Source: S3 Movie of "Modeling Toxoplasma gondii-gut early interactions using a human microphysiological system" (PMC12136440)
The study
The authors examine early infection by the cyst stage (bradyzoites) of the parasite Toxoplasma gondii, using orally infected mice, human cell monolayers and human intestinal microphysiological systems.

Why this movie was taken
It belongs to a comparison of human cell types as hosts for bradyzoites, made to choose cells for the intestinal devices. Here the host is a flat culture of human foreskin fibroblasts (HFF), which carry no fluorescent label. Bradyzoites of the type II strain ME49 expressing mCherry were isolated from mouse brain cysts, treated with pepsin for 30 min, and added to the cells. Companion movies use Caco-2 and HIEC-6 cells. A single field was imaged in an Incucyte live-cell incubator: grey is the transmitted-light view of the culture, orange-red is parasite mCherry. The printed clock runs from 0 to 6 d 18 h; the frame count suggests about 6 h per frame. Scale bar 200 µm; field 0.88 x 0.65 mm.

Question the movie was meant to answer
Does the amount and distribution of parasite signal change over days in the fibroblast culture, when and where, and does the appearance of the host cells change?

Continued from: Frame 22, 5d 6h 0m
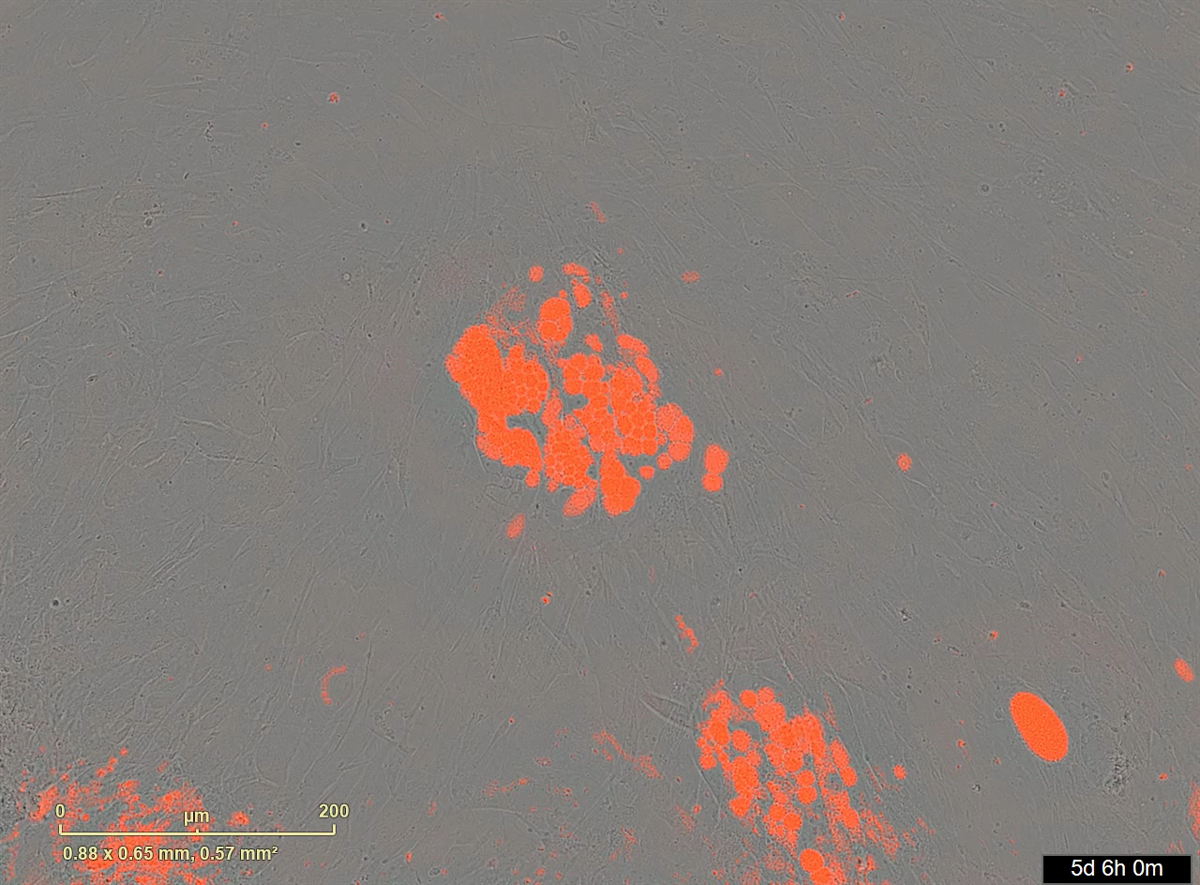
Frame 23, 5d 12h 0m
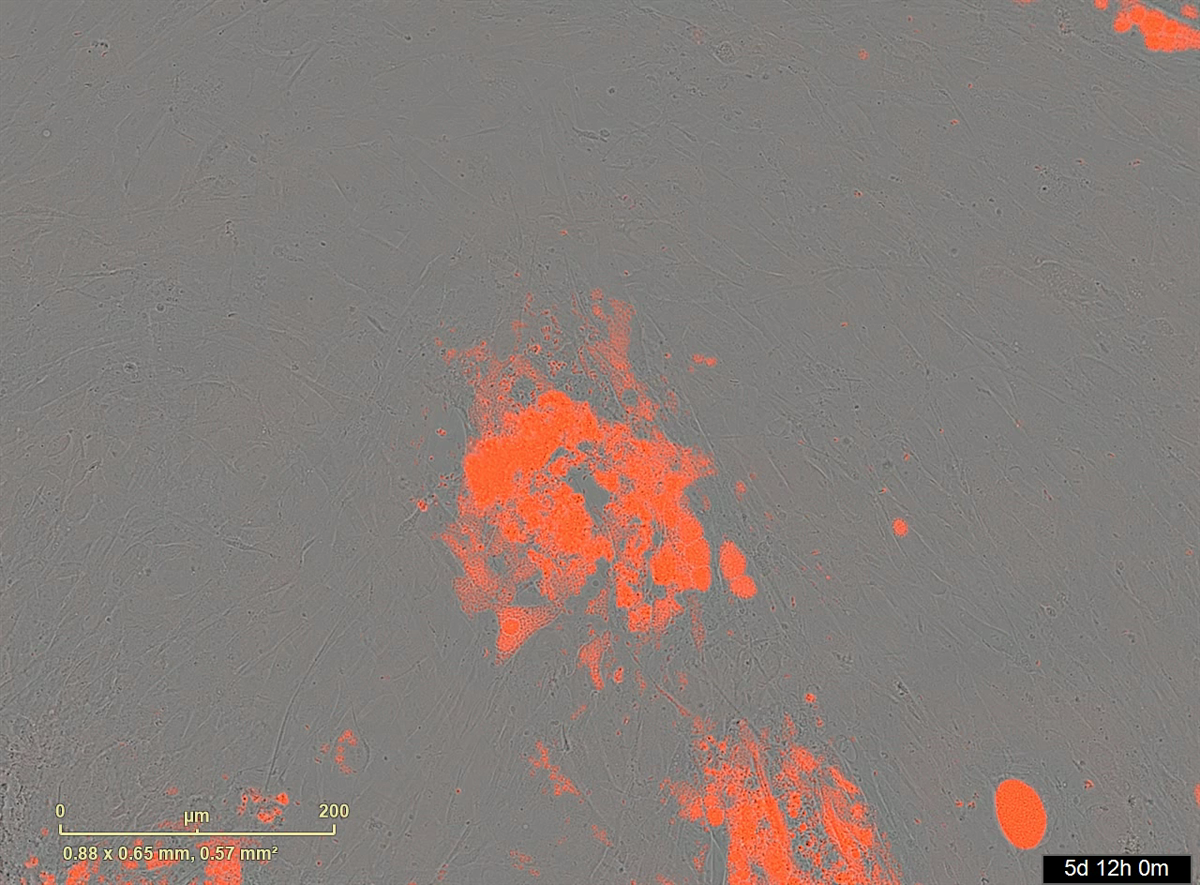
Many second-generation vacuoles at the upper site now rupture close together, and the parasites they release crowd into surrounding fibroblasts. The mosaic of sharply bounded vacuoles gives way within 6 h to a ragged, pitted mass of fine grains, with a granular fringe that lengthens the focus from roughly 185 to 290 µm. Division alone would not erase so many boundaries while shedding single parasites.

Grains fill angular, fibroblast-shaped areas, suggesting that many parasites invade the same cell at once. At the lower-left edge, a persisting round vacuole now sits within a densely speckled cell, probably superinfected. Several vacuoles on the right flank and the pair beside them stay intact, so egress is clustered but incomplete.

The lower site also loosens into grains and streaks along the fibroblasts. The late-starting vacuole remains intact without clear further growth. The field's shift of about 65 µm brings another infected mass into view. Distant fibroblasts stay aligned; pockets within the focus may mark host loss, but no clear plaque is established.

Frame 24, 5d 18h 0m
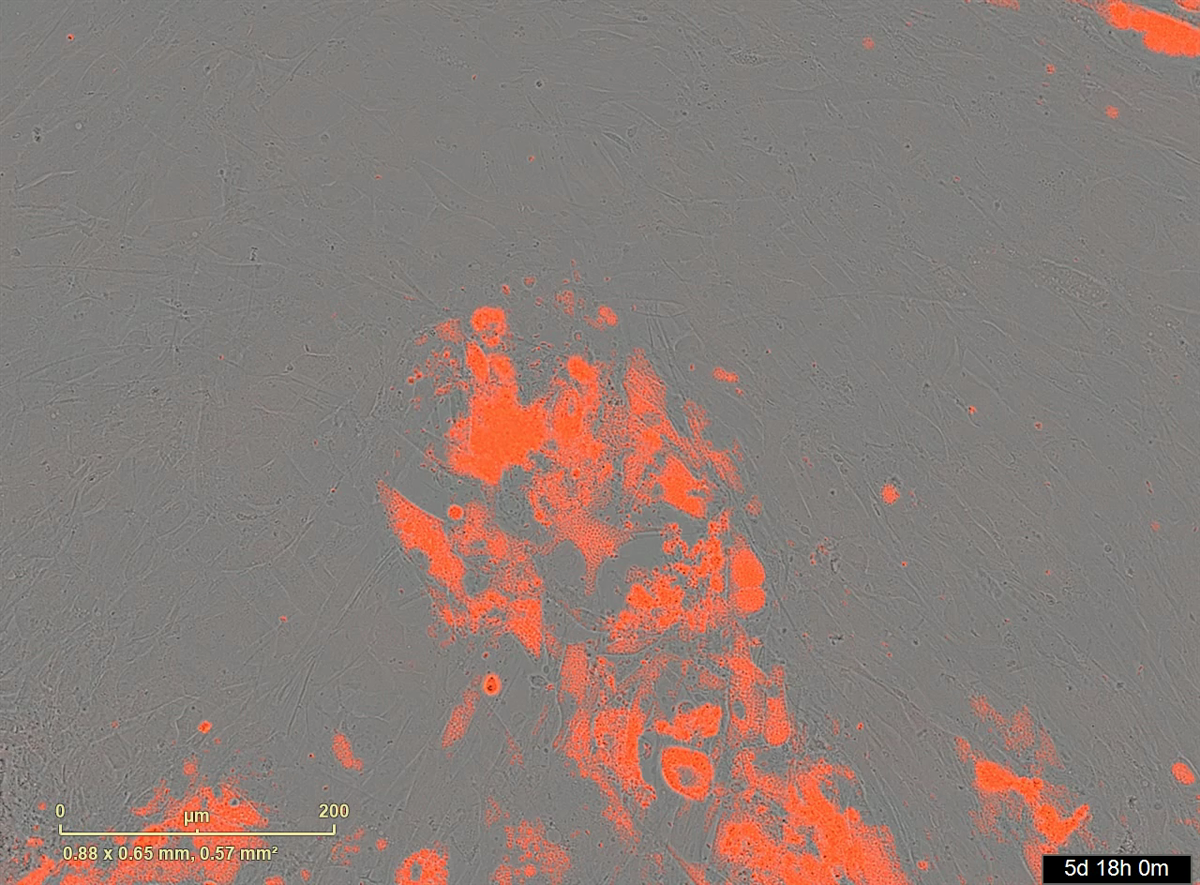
Lysis now outpaces the fibroblast sheet's ability to stay closed. Smooth patches without cell texture open inside the upper focus, some 40 to 60 µm across and edged by concave, taut-looking cell borders. Dead hosts have probably detached while survivors pull back, so the pockets suspected earlier now look like a beginning plaque.

The released parasites reinfect at high density. The compact mass breaks into separate angular cells filled with evenly spaced grains, probably many single parasites or very young vacuoles per host. Similar cells now occupy the formerly sparse fibroblasts between the upper and lower sites, nearly joining them. One rounded body, about 40 µm wide, carries mCherry around a dim centre; it may be an infected cell detaching, the centre perhaps its nucleus.

The late-starting vacuole finally appears to burst: a ragged mass with granular cells beside it replaces the smooth oval. The paired vacuoles stay intact, so egress remains unsynchronised. Distant fibroblasts remain aligned and confluent.

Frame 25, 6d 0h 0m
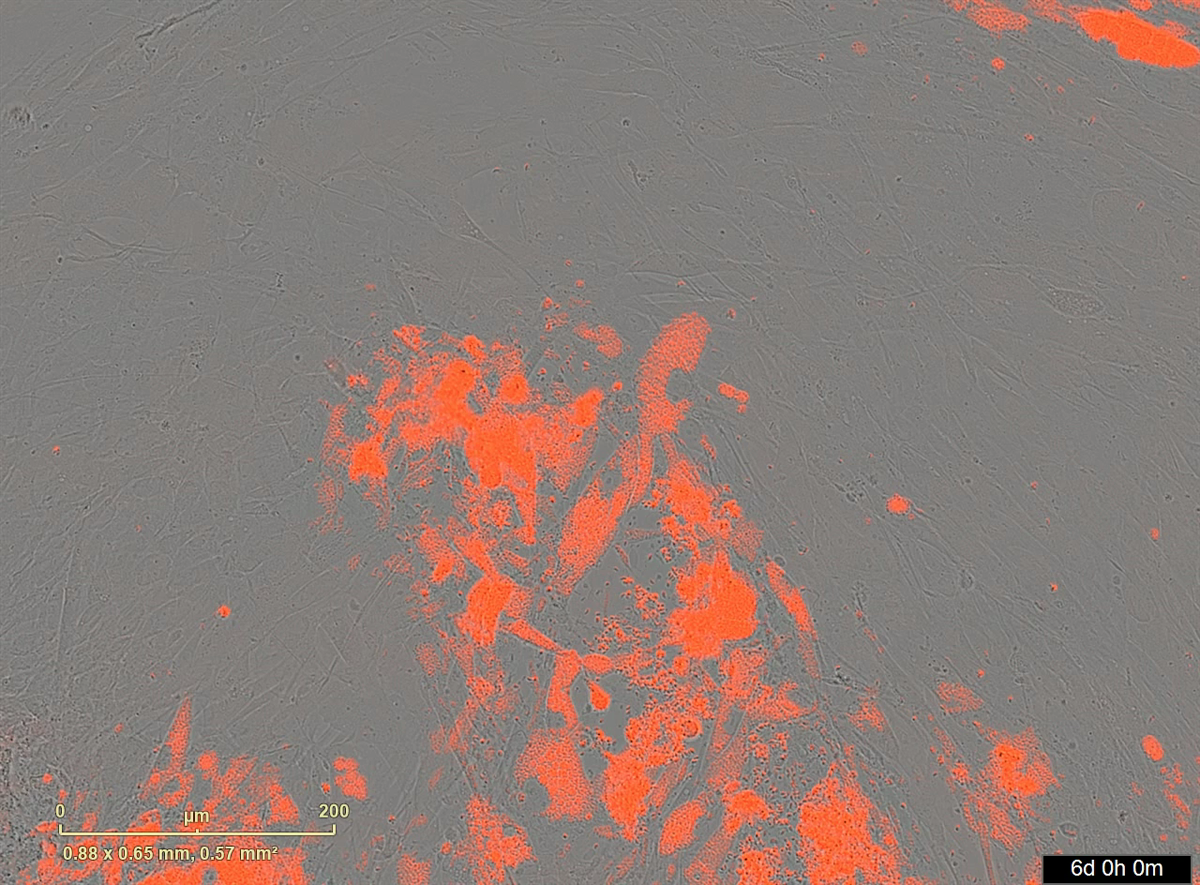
The infected fibroblast sheet is breaking down: the suspected plaque is now better supported as host cells are lost faster than survivors can cover the gap. The pockets inside the upper focus have merged or shifted into a cell-free area roughly 80 to 90 µm across, with another of about 50 µm below it. Single parasite-sized grains and small clumps lie on the exposed surface, probably parasites left after lysis without a host to enter. Heavily infected survivors are drawn into narrow, taut strands, probably because neighbours no longer support them.

The large ring-shaped infected cell is gone, leaving loose clusters nearby, so it lysed or detached. The paired vacuoles lose their smooth outlines within a larger lobed mass and have probably ruptured.

Meanwhile, new hosts fill: evenly grained, spindle-shaped fibroblasts border the gap, and the left flank extends outward by roughly 60 µm. Distant fibroblasts remain aligned and confluent, so the damage still tracks local parasite spread.

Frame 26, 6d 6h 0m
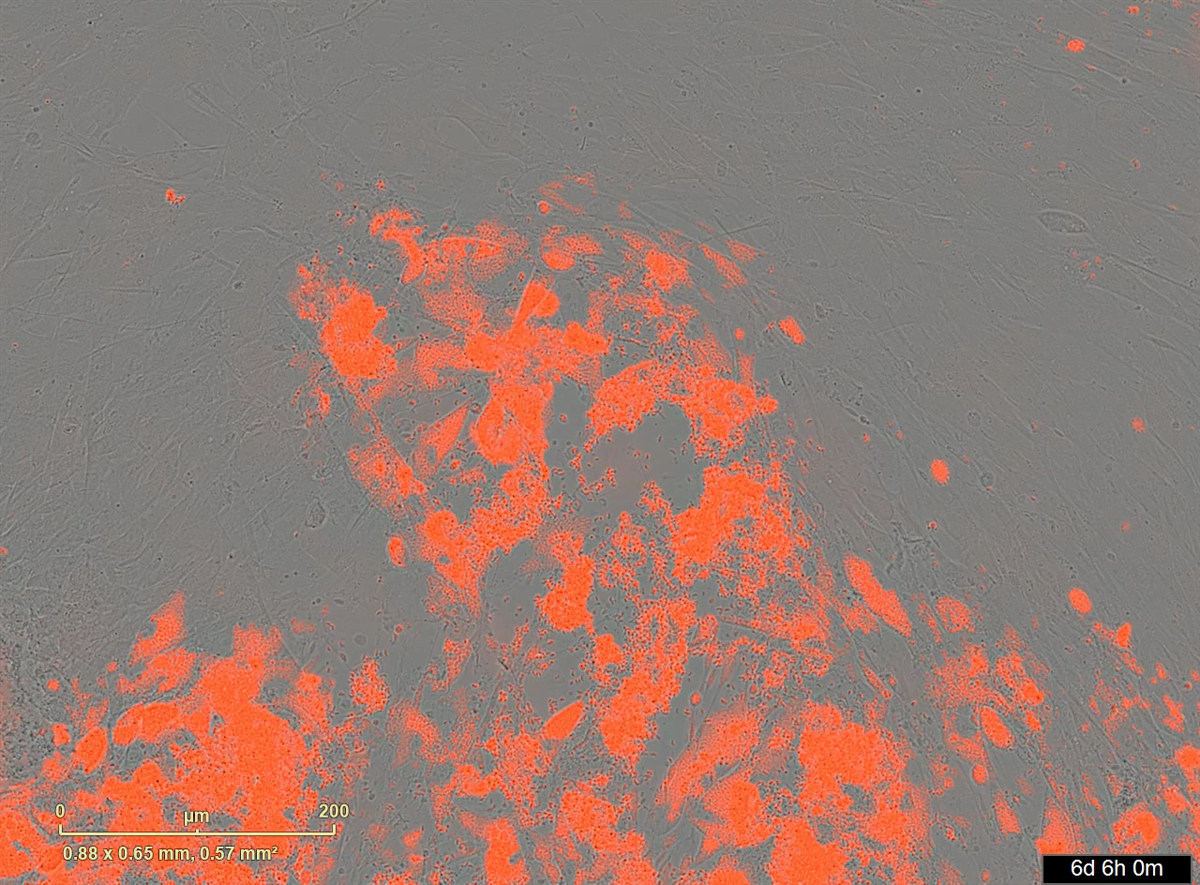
Synchronous-looking lysis now sweeps the centre of the focus, and the plaque is established. The taut, evenly grained fibroblasts that bordered the gap at 6 d are no longer recognisable; in their place lie ragged heaps of separate, parasite-sized grains. The main cell-free area spans about 100 µm, with further smooth gaps below it. Where concave host borders edged the opening before, loose parasites now line it, so these survivors probably burst rather than simply pulling back. Many parasites are probably extracellular, and mCherry does not show whether they remain viable or infectious.

Infection still advances at the rim: after allowing for an uneven upward shift of roughly 60 µm, newly grained, spindle-shaped fibroblasts extend the upper edge by a few tens of micrometres. Compact vacuole-like bodies persist along the right flank, so egress remains incomplete there. The shift also exposes more of the lower infected masses, so the gain in mCherry area overstates growth. Distant fibroblasts stay aligned and confluent.

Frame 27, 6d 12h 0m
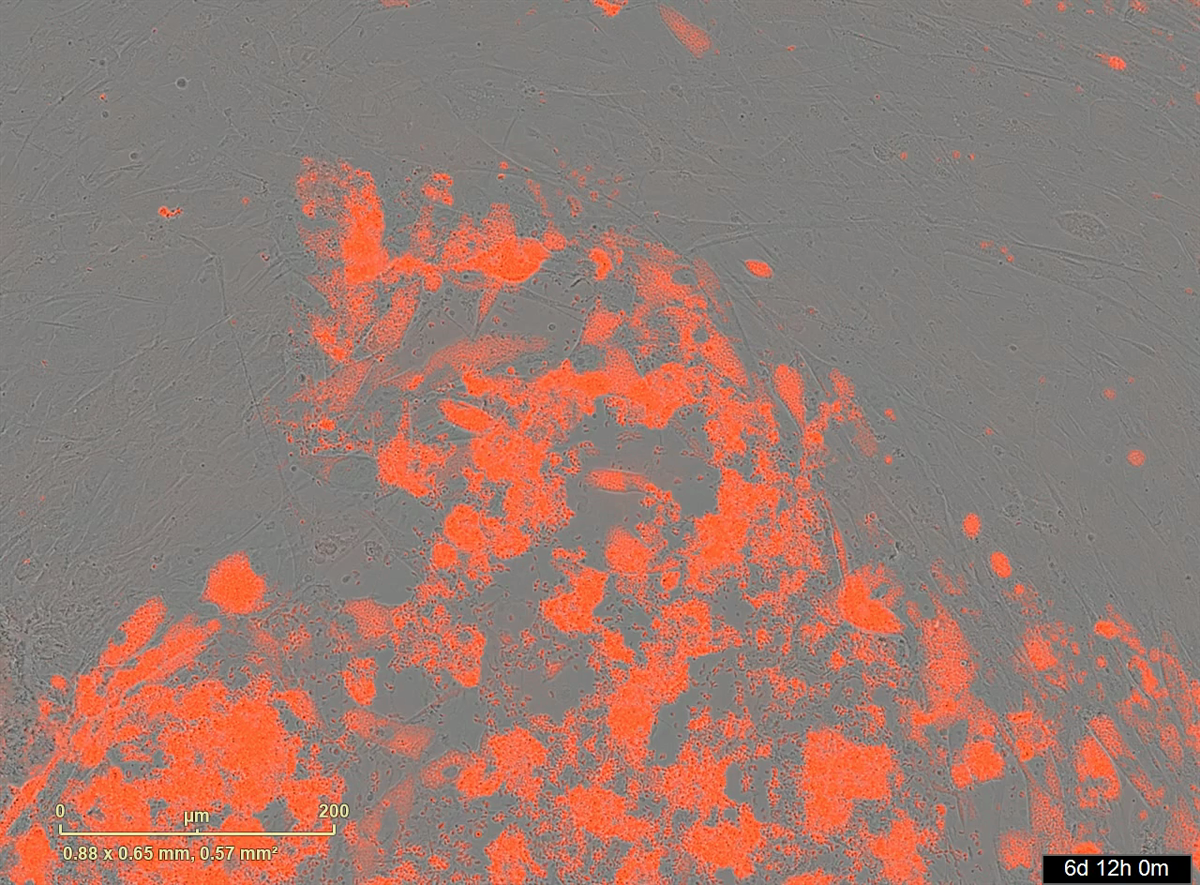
The central lysis now extends toward the upper left of the focus, while new infections keep filling at its edges. The rounded masses and angular infected cells that occupied this flank at 6 d 6 h are mostly gone or rearranged. In their place is a second smooth opening, roughly 80 to 100 µm long and crossed by thin, straight strands, probably host processes or matrix left under tension. A dense infected mass at its outer edge lies about 70 µm farther out, though debris nearby barely moves, so the weakened sheet is probably retracting as well as lysing.

The original gap persists without closing. A spindle-shaped infected cell now lies within it, perhaps a stranded survivor. Below, loose single parasites spread more widely between clumps.

Along the right flank, a compact elongated body becomes a ragged fan, suggesting rupture, and evenly grained fibroblasts appear nearby. A dense, round body about 45 µm wide above the lower-left mass may be an infected cell rounding up. Distant fibroblasts stay aligned and confluent.

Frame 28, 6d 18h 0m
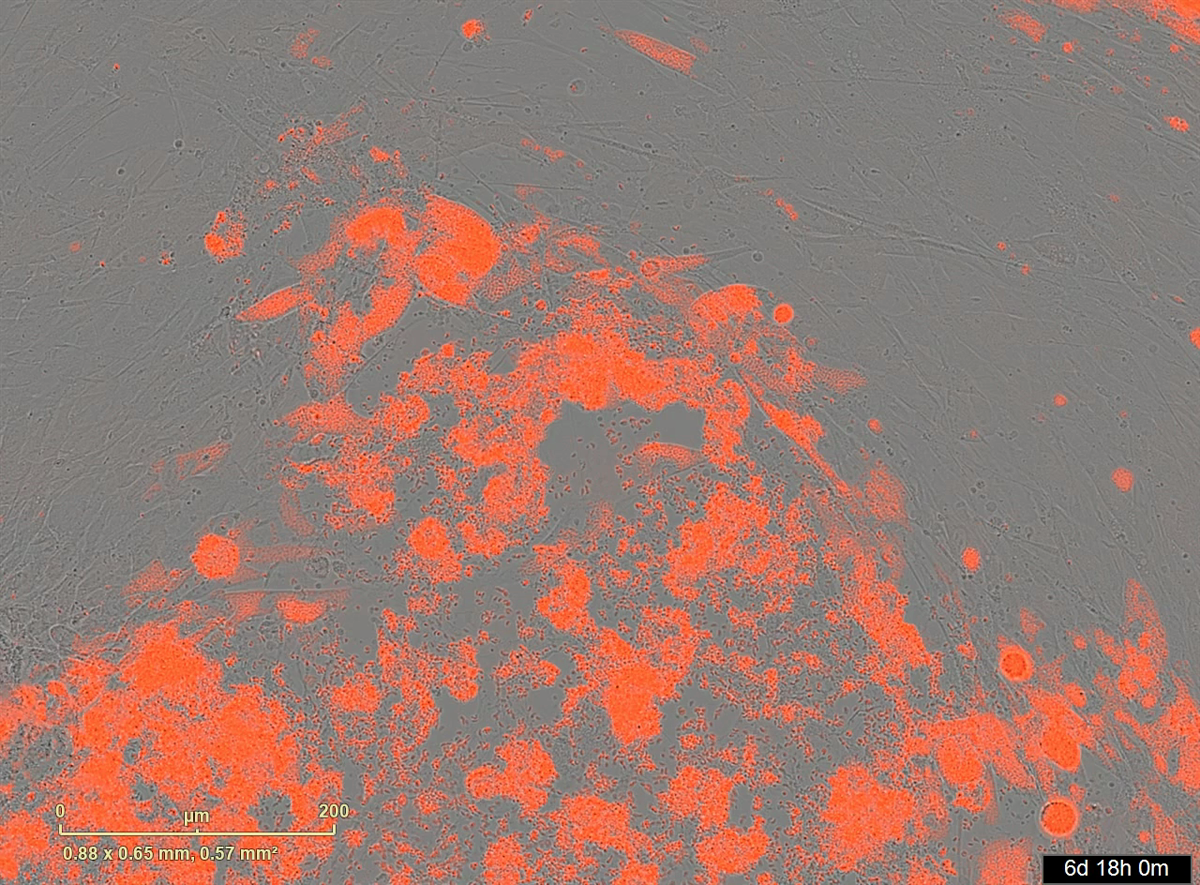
Parasites keep escaping from exhausted hosts in the centre of the focus, and intact infected fibroblasts around it now begin to lose their grip. Several clumps below the gap loosen into separate parasite-sized grains, and the ragged fan and grained fibroblasts on the right flank give way to a loose band, consistent with further egress. The main gap stays open, about 115 µm wide, and still holds what is probably the same stranded infected cell.

At the rim, infected cells draw into large, smooth-edged lobes, the biggest about 60 by 80 µm. Round, sharply rimmed bodies near 25 µm appear on the right flank, probably infected cells detaching. The second opening narrows and fills with grains, so part of it was probably temporary retraction rather than permanent loss.

Infected cells and loose parasites now span the whole width of the lower field, and mCherry covers about a quarter of the view. A mass entering at the upper right reflects sheet shift at least partly. Beyond the right flank, isolated rosette-like vacuoles under 20 µm persist inside normal-looking fibroblasts; the one followed since about 5 d has not burst, so a slower front runs ahead of the destruction. More distant fibroblasts remain aligned: the fibroblasts support repeated growth, but host loss stays within the heavily infected area through nearly seven days.

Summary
*Toxoplasma* invades a fibroblast, divides inside a vacuole, lyses the host and reinfects its neighbours, so a few successful founders become expanding lesions. The fibroblast sheet starts confluent, with only one or two parasite-sized mCherry specks. About a dozen small foci are detectable by 24 h, but only a few become growing vacuoles by 2 d to 2 d 12 h, at a pace near one division per 6 h. The first release comes between 3 d and 3 d 12 h, as two vacuoles break into scattered grains. Reinfected neighbours contain clusters by 4 d 12 h, which mature into packed vacuoles by 5 d 6 h. Many of these rupture by 5 d 12 h. Cell-free patches open at 5 d 18 h, and a plaque is established by 6 d 6 h. By 6 d 18 h the plaque holds mostly loose parasites and clumps, while infected hosts at its rim round up or retract. This lytic growth suggests conversion from bradyzoite to tachyzoite, but constitutive-looking mCherry cannot identify the stage.

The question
The movie answers clearly that parasite signal increases and spreads. mCherry covers almost none of the field at 0 d, under 0.1% at 2 d 6 h when separate vacuoles stand out, about 5% at 5 d 6 h as compact lesions, 13% at 6 d and 26% at 6 d 18 h as lesions merge. Spread is mainly around burst sites, though isolated vacuoles also grow about 150 µm ahead of them. Host appearance also changes, but late and within the infected area: fibroblasts look normal around early vacuoles, then lyse, retract and leave gaps from 5 d 18 h, while distant cells remain aligned. The amount of growth is answered only partly, because the sheet shifts infected areas into view, and one field without an uninfected control cannot give a rate or exclude other causes of damage. In the companion movies, parasite signal ends near 1% of the field in Caco-2 cells and 20% in HIEC-6 cells, so fibroblasts appear highly permissive, though each is again a single field.

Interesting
1. One late-starting vacuole reaches nearly 60 µm and stays intact until about 5 d 18 h, although earlier ones burst at 20 to 27 µm. Its growth slows in the last 12 h before it bursts. It could be delayed in egress or partly cyst-like, although in other work HFF did not support division as bradyzoites after brain-cyst infection (PMC10653814). The size difference is clear; the cause is a guess. SAG1, BAG1 and *Dolichos* lectin staining, plus calcium-ionophore-triggered egress, would separate these.

2. Many neighbouring vacuoles rupture between 5 d 6 h and 5 d 12 h, while others nearby persist. Shared hosts, similar age or a signal from lysing neighbours could explain this. I am fairly confident of the clustering, but not of signalling. Minute-scale imaging with a calcium reporter and egress inhibitors would test it.

3. Infected survivors become taut strands, and the second opening partly closes at 6 d 18 h. Host tension may therefore help shape the plaque alongside lysis. Confidence is moderate, since the sheet also shifts. Actin labelling, traction-force microscopy and blebbistatin could test this.

